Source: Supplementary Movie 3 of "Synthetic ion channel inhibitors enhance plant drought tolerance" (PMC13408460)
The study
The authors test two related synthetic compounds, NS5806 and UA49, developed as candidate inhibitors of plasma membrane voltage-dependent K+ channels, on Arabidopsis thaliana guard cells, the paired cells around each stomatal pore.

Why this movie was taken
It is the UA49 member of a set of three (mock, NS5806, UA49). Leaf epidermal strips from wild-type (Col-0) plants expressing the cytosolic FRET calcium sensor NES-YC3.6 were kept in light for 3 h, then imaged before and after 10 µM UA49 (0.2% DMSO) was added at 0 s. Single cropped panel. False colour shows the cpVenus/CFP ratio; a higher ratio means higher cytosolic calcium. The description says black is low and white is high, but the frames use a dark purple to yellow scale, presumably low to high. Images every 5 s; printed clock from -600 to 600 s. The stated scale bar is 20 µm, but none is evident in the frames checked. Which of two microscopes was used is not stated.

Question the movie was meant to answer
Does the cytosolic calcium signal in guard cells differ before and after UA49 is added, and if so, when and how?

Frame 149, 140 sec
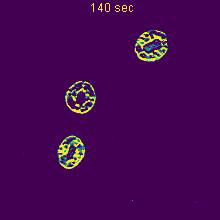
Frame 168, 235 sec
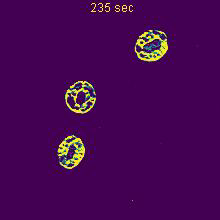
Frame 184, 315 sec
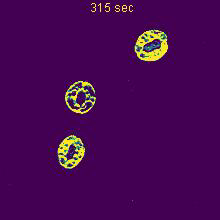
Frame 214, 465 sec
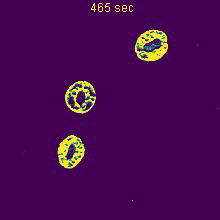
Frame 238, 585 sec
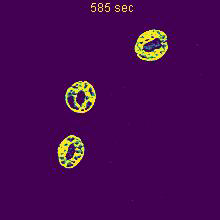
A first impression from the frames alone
A candidate K+ channel inhibitor is followed, after about two minutes, by a sustained rise in cytosolic calcium. Frames: the ten minutes before UA49 show only local flicker and one brief single-cell rise. After UA49 the YC3.6 ratio rises in all three stomata, from about 130 s in the lowest, 140 to 150 s in the uppermost and 205 s in the middle, and it is still raised at 600 s. Earlier notes: the mock companion shows no lasting rise, and the NS5806 companion shows a later one in two of three stomata. Inference: simple K+ channel block does not obviously predict this. Blocking K+ influx could alter membrane voltage and open voltage-sensitive calcium entry, or UA49 may have another target. One alternative is a shortage of energy or proton gradient that weakens Ca2+-ATPases and H+/Ca2+ exchangers. The slow onset and long plateau fit failing removal as well as added entry. A direct effect of the compound on sensor pH or fluorescence also needs excluding.

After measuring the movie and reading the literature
Potassium channel blocker raises guard cell calcium
After the potassium channel blocker UA49 is added, the calcium reading rises within two to three and a half minutes in all 3 leaf pores in the movie and is still high at ten minutes, which is real but is the source paper's own headline result.

What is untested comes first. The movie shows only a colour-coded ratio from three stomata on one strip, so it cannot separate the two emission channels, measure fold change, or test a mechanism.

What is seen is clear. All 3 of 3 stomata show a lasting rise after UA49, starting at 130, 145 and 205 s, with the displayed signal at 450-600 s 2.4, 1.7 and 1.5 times baseline. Two peak at 325 and 430 s and ease; the third is still climbing at 600 s. One stoma also has a brief rise near -320 s and another just before its lasting rise. The compressed colours match the viridis scale poorly, but green and luminance alone give the same onsets. Drift is about a pixel, the background is flat and no frames repeat.

The companions agree: mock 0 of 3, NS5806 2 of 3 with a weak late third. The NS5806 movie has two simultaneous baseline steps that look instrumental; the UA49 movie has none.

The source paper reports this as a main result. Fig. 5a,b,d plot and quantify it, the text cites these movies, and a reviewer remarked on its slow onset and length.

Of the reader's two mechanisms, calcium entry is better supported. EGTA removes most of the rise, calcium in the endoplasmic reticulum goes up, and the mutant lacking inward K+ channels responds far less. Failing pumps would be expected to empty the reticulum, and a general energy poison should affect pavement and root cells, which stay flat. A sensor artefact is unlikely because a potassium sensor with the same fluorophore pair moves the other way in guard cells. Acid aryl ureas can carry protons and I found no ATP or pH reading, so a small contribution stays open.

The link from K+ channels to calcium is the weak point, and several measurements count against a simple account. Some mutant cells still respond. Washing out NS5806 partly restores KAT1 current in oocytes but does not lower calcium in guard cells, whereas washing out UA49 does lower it. A voltage dye suggests hyperpolarisation with UA49 but no change with NS5806. UA49 also inhibits other K+ channels. And catechin gallates, which block the same channels, reduce guard cell calcium transients. I put hyperpolarisation as the link at 45%.

Verdict: confirmed in 3 of 3 stomata, already published by the authors; little is new beyond onset times per stoma.

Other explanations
1. Failing Ca2+ removal from an energy or proton-gradient shortage (reader's alternative). Test needed, not found in the passages read: ATP and cytosolic pH readings. For: slow onset; reduced H+-ATPase phosphorylation, though ABA does the same; UA49 carries the 3-chloro-5-trifluoromethyl aryl urea half used in a known series of bisaryl proton carriers. Against: ER Ca2+ rises though ER pumps need ATP; EGTA removes most of the rise; kincless, pavement and root cells mostly do not respond; root growth is normal. Main cause 5%; minor contribution 10%.
2. Sensor artefact. Test needed: Ca2+-insensitive sensor or separate channels; not found. For: channels not shown. Against: a cpVenus/CFP K+ sensor moves the opposite way, same sensor flat in other tissues, EGTA, a different ER sensor also rises. 2%.
3. Focus or illumination. For: the NS5806 movie has simultaneous steps in all stomata near -400 and -105 s and the mock drifts. Against: no such step in the UA49 movie; onsets staggered by 75 s. 2%.
4. Other target (Ca2+ channel or another K+ channel). For: NS5806 also activates TREK-1/2; NS5806 washout result; UA49 peaks are lower in hpca1, osca1 and osca1.3/1.7. Against: ICa unchanged in protoplasts (n=3-4); kincless. 20%.
5. Spontaneous activity or handling: mock 0 of 3. 1%.

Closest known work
Nearest: PMC13408460, the source (opened): same movie, same result, quantified. Nothing is left as new except per-stoma onset times.
PMC9313475 (opened in passages): catechin gallates inhibit KAT1, KAT2 and GORK in the same NES-YC3.6 guard cells, but reduce Ca2+ transients and block ICa; opposite outcome.
PMC13176460 (opened in passages): NS5806 activates TREK-1/2 and reversibly hyperpolarises neurons by about 6 mV; animal cells, not UA49.
PMC10452527 (opened in passages): related bisaryl compounds carry protons and uncouple mitochondria; not UA49 or NS5806, not plants.
PMC7312177 and PMC13150291 (search abstracts only): hyperpolarisation-activated Ca2+ channels, and ER-driven spontaneous oscillations, in guard cells.

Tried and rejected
1. Synchrony between stomata during the rise: 1 of 3 pairs (lowest and uppermost) correlates, r 0.41, circular-shift p 0.038; the others 0.03 and 0.17; the mock also has 1 of 3 pairs at r 0.48. Rejected.
2. Oscillation on top of the rise: irregular peaks in most halves, also in NS5806, but the mock spikes too and the scale is clipped. Not claimed.
3. Partner guard cells rising separately: half-stoma onsets differ by 10-45 s, but the split is geometric and the largest gap comes from the brief 85-100 s rise. Not claimed.
4. UA49 faster than NS5806: seen in these two movies, but n is 3 each, the NS5806 baseline steps, and Fig. 5b overlaps. Rejected.
5. Dimmest stoma rises most: expected from clipping.
6. K+ falls after Ca2+ rises (Supp. Fig. 4a from about 4-5 min versus about 2 min for Ca2+ in Fig. 5b): separate representative traces, sensors differ; not claimed.

